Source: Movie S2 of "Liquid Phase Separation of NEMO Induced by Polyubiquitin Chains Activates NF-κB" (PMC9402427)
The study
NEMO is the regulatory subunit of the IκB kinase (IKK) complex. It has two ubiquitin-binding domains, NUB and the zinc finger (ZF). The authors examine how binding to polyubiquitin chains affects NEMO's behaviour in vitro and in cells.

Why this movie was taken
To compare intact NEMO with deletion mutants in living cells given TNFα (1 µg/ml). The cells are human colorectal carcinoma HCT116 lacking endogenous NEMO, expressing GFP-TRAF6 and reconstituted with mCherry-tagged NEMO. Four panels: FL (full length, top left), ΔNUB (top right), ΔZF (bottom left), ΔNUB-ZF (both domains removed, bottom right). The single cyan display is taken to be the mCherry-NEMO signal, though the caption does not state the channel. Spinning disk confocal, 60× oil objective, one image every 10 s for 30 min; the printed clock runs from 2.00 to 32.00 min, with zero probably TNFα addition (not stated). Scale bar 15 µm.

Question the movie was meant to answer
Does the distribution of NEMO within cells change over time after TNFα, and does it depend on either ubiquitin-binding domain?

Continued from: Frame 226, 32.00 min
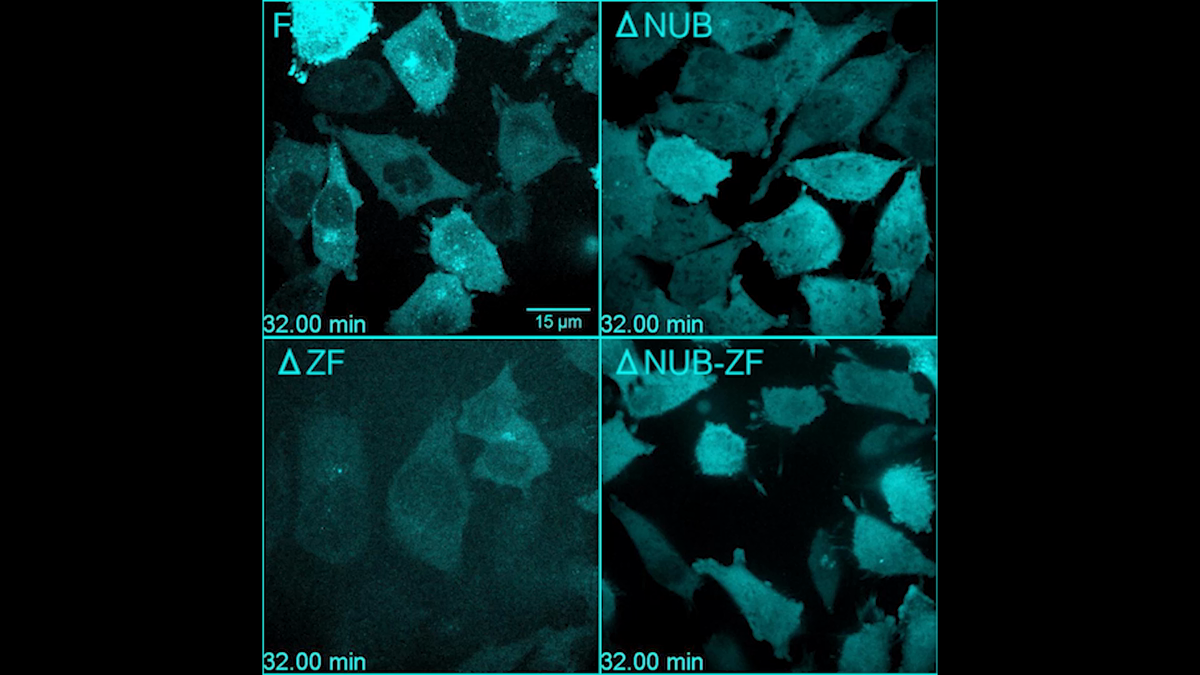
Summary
NEMO scaffolds the IKK complex and, in other work, brings it to ubiquitin chains built after TNFα binds its receptor, where IKK is activated to release NF-κB. At 2 min, full-length NEMO is mostly cytosolic with few foci. At about 3 min it begins gathering into separate puncta, which increase in number and brightness to a plateau at about 7–11 min, some eight to nine times the starting number. Many chain-NEMO contacts probably hold each cluster together while enough cytosolic NEMO remains for exchange. The puncta barely move (about 0.2 µm in a minute), suggesting that they are anchored, perhaps at receptor complexes. From about 12 min they slowly decline; half of the rise is lost by about 20 min and the number levels off, low, from about 28 min. Chain trimming or internalisation of receptor complexes probably removes the docking sites; neither is shown. ΔNUB and ΔNUB-ZF stay dispersed, apart from a few faint foci in dim ΔNUB cells, and ΔZF only loses perinuclear specks that were already there. Several ΔNUB-ZF cells retract or round up, yet their NEMO does not form scattered clusters.

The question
Yes: full-length NEMO redistributes from the cytosol into puncta and largely returns. Compare 2.00, 8.83 and 32.00 min. Neither single-domain mutant shows this burst, so NUB and ZF both appear necessary, and neither suffices alone. This agrees with other work in which loss of either NUB (UBAN) or ZF abolished TNFα-induced NF-κB signalling in mouse fibroblasts (PMC4703965). The movie answers the question clearly for visible clustering in these fields, but only partly for mechanism. It does not show ubiquitin, direct binding or IKK activity. Each construct has one field, with no pre-stimulus frame or untreated control, and GFP-TRAF6 is also expressed. Expression is unmatched: ΔZF is mostly dim, although dim full-length cells cluster, and bright ΔNUB could hide weak foci. One full-length cell is saturated. Nuclei sharpen in several full-length cells until about 17–20 min, so a focus change may exaggerate the early loss, but the decline continues afterwards.

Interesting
Full-length cells lose their clusters at different times, with half-loss between about 13 and 27 min, and this does not simply follow brightness: a dim cell beside the narrow one keeps puncta longer than some bright cells. Cells may differ in receptor number, or in deubiquitinases such as CYLD, which limits K63 and linear chains at other receptor complexes (PMC4819907). Confidence is moderate for the pattern, low for the cause. Track puncta in three dimensions against NEMO level and receptor number, with and without CYLD or A20.

ΔNUB appears less excluded from nuclei than ΔNUB-ZF at 2.00 min (about 0.7 against 0.5 of cytoplasm). By about 4.5 min, after the ΔNUB-ZF focus shift, both are about 0.7, so focal plane may explain the difference. Confidence in a real effect of the ZF is low. Measure nuclear and cytoplasmic NEMO in full z-stacks of expression-matched cells before testing nuclear export.

Several ΔNUB-ZF cells withdraw extensions or round up (16.67, 20.50, 24.33, 32.00 min). This could be adhesion loss, light stress or TNFα sensitivity from failed survival signalling. Cells also shrink or pull in tails under IL-1β in the companion Movie S1, including a ΔZF cell, so neither TNFα nor loss of both domains is required. The retractions are clear, but a link to the mutation is uncertain. Compare all constructs with and without cytokine and illumination, using caspase and adhesion reporters.

